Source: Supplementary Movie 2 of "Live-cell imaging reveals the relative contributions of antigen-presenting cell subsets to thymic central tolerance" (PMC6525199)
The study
The authors use two-photon microscopy of live mouse thymic slices to watch thymocytes meet antigen-presenting cells that display self-antigens, while monitoring calcium in the thymocytes as a proxy for T-cell receptor signalling.

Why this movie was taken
It illustrates the imaging approach. OT-I CD8 single-positive thymocytes (Rag2-/- background), whose receptor recognises an ovalbumin peptide on MHC-I, were laid on a RIP-OVAhi slice, which expresses secreted ovalbumin as a model tissue-restricted antigen. Green: AIRE+ medullary thymic epithelial cells (mTECs; GFP reporter, probably Adig). Thymocytes are pseudocoloured by Indo1 emission ratio (top colour bar, 0 to 2): white is high intracellular calcium, purple is low. Coloured lines are thymocyte paths, coded for time (bottom bar). Single panel, maximum intensity projection through 40 µm, one image every 15 s for about 15 min; clock at lower right. Scale bar probably 30 µm (the value given for the matching figure panels).

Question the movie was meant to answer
How do OT-I thymocytes move, what are their calcium levels, and how are they positioned relative to AIRE+ mTECs in a slice that expresses ovalbumin?

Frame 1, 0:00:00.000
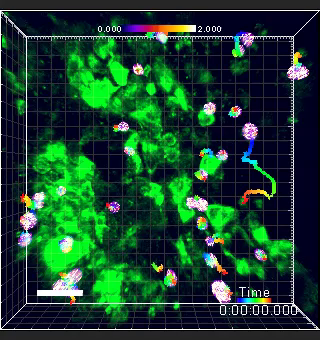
This is the thymic medulla, where developing T cells are tested against self-antigens. AIRE drives medullary epithelial cells (mTECs) to express tissue-restricted genes. They can present the products themselves or pass them to dendritic cells, which are unlabelled here. In RIP-OVAhi tissue secreted ovalbumin plays that self-antigen, and every OT-I thymocyte carries a receptor for its peptide on MHC-I. From other work, strong receptor engagement raises cytosolic calcium and slows or stops the thymocyte, and sustained signalling can lead to deletion. The experiment asks whether these cells signal and arrest, and where they do so relative to AIRE+ mTECs.

The AIRE reporter reveals a patchy epithelial network of dense clusters and scattered cells, some with dark, probably nuclear, centres. Many thymocytes already have high Indo1 ratios, though ratios are speckled within single cells and one thymocyte in a gap between mTECs reads mostly low. Full paths are drawn in advance: most will stay within about a cell diameter or two, while one at the network's edge will wander far. High calcium with confinement fits antigen recognition, probably under way before filming. Several thymocytes overlie or abut AIRE+ mTECs, but in a 40 µm projection overlap does not prove contact, nor does the reporter identify who presents ovalbumin.

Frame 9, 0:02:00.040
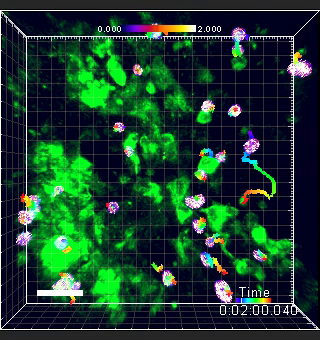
The OT-I thymocytes split into an arrested majority and a few that keep crawling. Most remain within about a cell diameter of where they began, including the two flanking one isolated mTEC and the one against a smaller mTEC nearby. Their continued association, with largely high though speckled Indo1 ratios, fits sustained receptor engagement, but the projection still cannot prove contact.

The wanderer advances steadily through a region with little reporter signal, covering roughly 10 µm in two minutes if the bar is 30 µm. Its ratio looks more mixed than at the start, possibly because it is not firmly engaged, though the speckle makes that tentative. A nearby stationary thymocyte reads high without an obvious AIRE+ neighbour; an unlabelled dendritic cell or reporter-negative mTEC could be presenting to it.

Some upper mTECs look fainter, probably from slice drift in depth, since AIRE reporter protein is unlikely to be lost this quickly.

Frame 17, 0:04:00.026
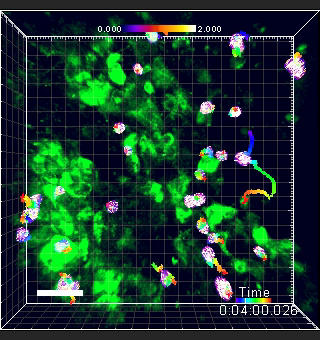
Most OT-I thymocytes remain arrested with high Indo1 ratios. Individual cells reading high have now stayed nearly in place for four minutes, which favours prolonged engagement over brief antigen sampling.

The wanderer's ratio seems to rise from mixed to predominantly high after about three minutes, yet it still covers roughly 10 µm, about 5 µm/min. Calcium elevation and arrest are therefore not tightly coupled in this cell. It may be sampling antigen on an unlabelled dendritic cell, since no AIRE+ mTEC lies beside it, although speckle leaves the size of the rise uncertain.

A third thymocyte becomes visible beside the isolated mTEC and stays there, joining the two that persist. It probably moved up or down into the volume or along the mTEC's surface. Near the upper margin, another thymocyte advances about 5 µm toward an AIRE+ cell and now reads mostly high, but this projection cannot show whether contact triggered that signal.

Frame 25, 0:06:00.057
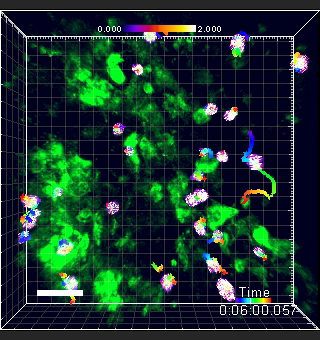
The two motile OT-I thymocytes strengthen the case that high calcium and arrest are separable here. The wanderer stays mostly high yet turns sharply and retraces sideways: it holds position briefly, covers about 6 µm in roughly 30 seconds around 4:15 to 4:45, then slows to little net movement. This stop-and-go behaviour fits local scanning or an encounter too weak to hold the cell, perhaps with an unlabelled dendritic cell. A second, elongated thymocyte, below the triangular mTEC, creeps about 7 µm while also reading high. Calcium can outlast a contact, so signals in moving cells may reflect earlier engagement.

Most others remain confined. All three thymocytes persist around the isolated mTEC, and the close pair beside another mTEC stays together, fitting prolonged antigen recognition.

Higher up, an AIRE+ cell becomes clearer beside a confined, high-ratio thymocyte, probably through depth drift. An apparent absence of AIRE+ neighbours therefore does not securely exclude one nearby.

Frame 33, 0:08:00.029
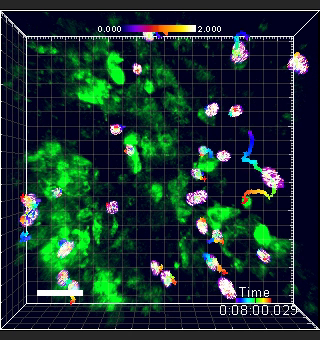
Arrest still dominates, and the wanderer shows again how a high calcium signal can fail to hold a thymocyte. After barely moving for about 45 seconds, it elongates and sets off again, covering roughly 15 µm in two minutes, mostly in the last minute. Its ratio stays substantial but looks more mixed as it speeds up, consistent with a weak or transient contact ending and calcium beginning to fall, though speckle makes this tentative.

The elongated thymocyte below the triangular mTEC, creeping earlier, has nearly stopped while still reading high, so arrest can be intermittent. Near the upper margin, the thymocyte approaching an AIRE+ cell gains about another 5 µm, merging in projection with a thymocyte already beside that cell. It now overlies the AIRE+ cell's edge, possibly engaging it.

Cells also enter and leave the imaged volume. Low in the field, a mostly high thymocyte appears beside an established one by 7:30, probably from another depth. Farther left, two cells now resolve where one was evident, through arrival or separation of overlapping cells. At the far left edge, the lowest of three thymocytes shrinks and is gone by 6:15, probably leaving the volume rather than dying. The three around the isolated mTEC persist.

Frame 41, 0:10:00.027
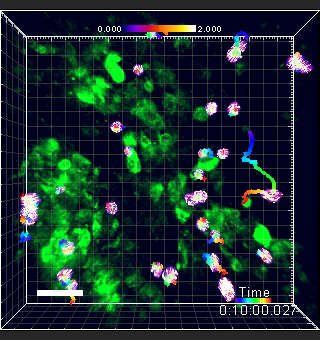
The OT-I population stays largely arrested for a tenth minute, still with high Indo1 ratios, while the wanderer repeats its stop-and-go scanning. It rounds up and creeps only about 4 µm until roughly 9:15, advances about 5 µm in the next 30 seconds, then slows and stretches sideways as it reaches a bend in its path. Its ratio stays mixed without a clear further fall, so the calcium decline suggested earlier remains unproven. A brief hold by an unlabelled presenting cell could explain the pause, but so could simple repolarisation before a turn.

Low in the field, one of two neighbouring thymocytes shifts a few micrometres away and then back, showing that confined cells still move locally. At the far left edge, the paired thymocytes read more uniformly high, possibly from renewed signalling, though overlap could contribute. The three around the isolated mTEC persist. The triangular mTEC blurs as ring-like mTECs elsewhere sharpen, fitting depth drift rather than AIRE loss.

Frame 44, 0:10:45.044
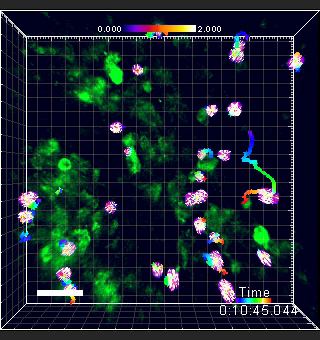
The OT-I thymocytes remain mostly arrested, with only local shape changes and short displacements over these 45 seconds. The wanderer creeps only about 2-3 µm past its bend while reading largely high, so its pause continues without a clear calcium fall. A brief contact could be holding it, but so could slow repolarisation. Low in the field, the right-hand neighbour elongates and shifts about 3 µm away from its partner, and the far-left pair separates into two distinct high-ratio cells, so earlier overlap probably contributed to that pair's apparent brightness.

Inside the left mTEC cluster, a small thymocyte that had been shrinking since about 9:30 disappears by 10:45, leaving only its path. Gradual shrinkage without fragments suggests that it moved out of the imaged depth; its disappearance is not evidence of deletion. The AIRE reporter drops by roughly 40% across nearly the whole field between 10:15 and 10:30, while the thymocytes and the mTEC pattern stay in place. A single uniform step is more likely a change in detection or display than loss of AIRE expression or a move in depth. The three thymocytes persist around the isolated mTEC throughout.

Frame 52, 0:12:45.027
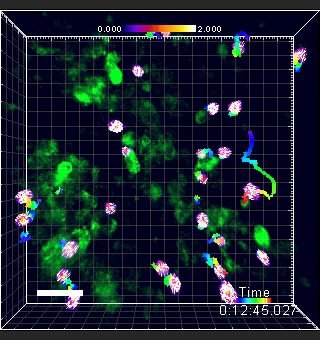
One confined OT-I thymocyte raises its calcium signal while three others move off. The riser sits just above an elongated AIRE+ mTEC in the upper network. Its ratio changes from mixed at 10:30 to almost uniformly high by 11:00-11:15 and stays there, with little displacement. Renewed receptor engagement in a cell already held in place would fit, although its outline also enlarges, so a shift in depth may contribute.

The wanderer leaves its bend, covering about 4 µm from 11:15 to 12:00 and 6 µm by 12:45, heading toward a small AIRE+ cell. Its ratio stays mixed to high without a clear change. The elongated thymocyte in the lower group resumes, gaining about 7 µm, so its arrest was temporary. At the lower left, a high-ratio thymocyte that had stayed beside a partner moves away by roughly 10 µm, partly hidden by the scale bar.

Two signals vanish between frames: one of the pair near the upper margin by 11:30, and the broad, high-ratio signal in the central group by 11:45. Loss of the tracked mask or exit in depth is likelier than deletion, since no fragmentation preceded either loss.

The three thymocytes persist around the isolated mTEC, whose reporter partly recovers, as expected if that cell drifts in depth rather than losing AIRE.

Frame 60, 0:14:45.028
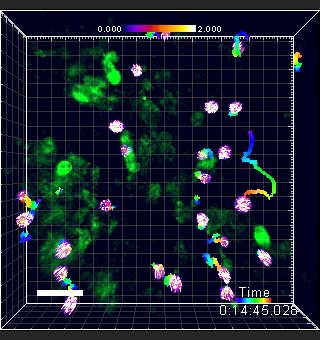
The wanderer reaches the small AIRE+ cell it was heading toward and now overlies it, probably scanning its surface. It lingers at first, then after about 13:30 rounds up and moves over that cell's position. It gains roughly 10 µm in all and is still creeping at 14:45, so any contact has not yet arrested it. Its ratio stays mixed to high throughout, and the signal cannot be credited to this mTEC because it preceded arrival.

The elongated thymocyte below creeps another 4 µm, still high. Most other OT-I cells hold position with substantial ratios, including the three around the isolated mTEC. The thymocyte in the gap is different: its ratio has stayed mostly low, and in the last 30 seconds it shifts about 3-4 µm toward the left mTEC cluster, so confinement here does not always come with high calcium. For the others, nearly 15 minutes of confinement with sustained calcium fits strong ovalbumin recognition, though the presenting cell remains unidentified. No deletion is visible, as expected: in thymic slices given a negative-selecting peptide, caspase 3 activation was first seen at about 2 hours [PMC3660248].

A high-ratio thymocyte at the upper right margin vanishes by 14:00 without fragmenting, probably by leaving the volume or losing its tracking mask.

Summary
AIRE+ mTECs help display tissue-restricted antigens in the medulla, directly or by passing them to dendritic cells. Here ovalbumin is the self-antigen, and OT-I thymocytes can recognise its MHC-I-bound peptide. In thymic slices, encounter with a negative-selecting peptide raises calcium and arrests thymocytes [PMC3660248].

Most OT-I cells were already confined with substantial Indo1 ratios at 0:00, and most trackable ones stayed so to 14:45, which fits sustained recognition begun before filming. Two thymocytes flanked an isolated mTEC at first; a third was visible by 4:00, and all three remained. One wanderer covered roughly 70–80 µm in bouts, pausing near 5:15–6:00 and slowing near 9:45–11:15, and overlay a small AIRE+ cell by 14:45. An elongated thymocyte below the triangular mTEC crept, nearly stopped by 8:00, then resumed by 12:45. A lower-left thymocyte set off after 10:45. A confined thymocyte in the upper network changed from a mixed to a high ratio at about 11:00. Several thymocytes vanished without visible fragmentation, probably by leaving the volume or losing their tracking masks. The AIRE reporter dimmed gradually, with some mTECs blurring as others sharpened; drift and bleaching explain this better than loss of AIRE expression. The abrupt whole-field drop between 10:15 and 10:30 is more likely a detection or display change.

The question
Largely answered for motion, partly for calcium and position. Most OT-I thymocytes move little, with a median of about 1.5 µm net per two minutes, and a minority migrate in stop-and-go fashion (0:00, 8:00, 14:45). Calcium is mostly high, including in moving cells, but speckle and near-saturated display ratios hide small changes. In the companion movie of an ovalbumin-free slice from the same experiment (Supplementary Movie 4), OT-I cells roam farther, about 7 µm by the same measure, and generally read lower on the same 0–2 scale. That contrast supports ovalbumin as the cause of arrest and calcium here, although displayed ratios also drift over time in that slice. Positions are mixed: three cells persist around one AIRE+ mTEC (4:00–14:45), others overlie mTEC clusters, and some sit in gaps without an obvious reporter-positive neighbour. The 40 µm projection cannot establish contact, and dendritic cells are unlabelled, so the movie does not show who presents ovalbumin. No deletion is visible, nor expected within 15 minutes.

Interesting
The wanderer keeps a mixed to high ratio while migrating. Calcium may outlast a contact, or weak engagement may signal without arresting the cell. The movement is certain, the persistent calcium fairly likely. Correlate single-cell speed with the raw Indo1 channels, with and without MHC-I blockade.

Three thymocytes share one isolated mTEC for over ten minutes. It may be a presentation hub, or an unseen dendritic cell may sit beside it. Association is clear in projection, contact uncertain. Add a CD11c reporter, measure 3D surface distances against randomised positions, and compare with slices lacking MHC-I on mTECs or dendritic cells.

Two confined thymocytes show that position and calcium can separate. One, in a gap between mTECs, reads mostly low throughout and barely moves until a 3–4 µm shift in the last 30 seconds. Another, near an elongated mTEC, switches to a lasting high ratio around 11:00 without moving. The gap cell may be held by something other than antigen or may be poorly viable; the second may have re-engaged antigen while already in place. Confidence is moderate for the displayed difference and low for the cause, because depth and dye drift can alter ratios. Image calibrated Indo1 in 3D from first encounter, with a viability dye.

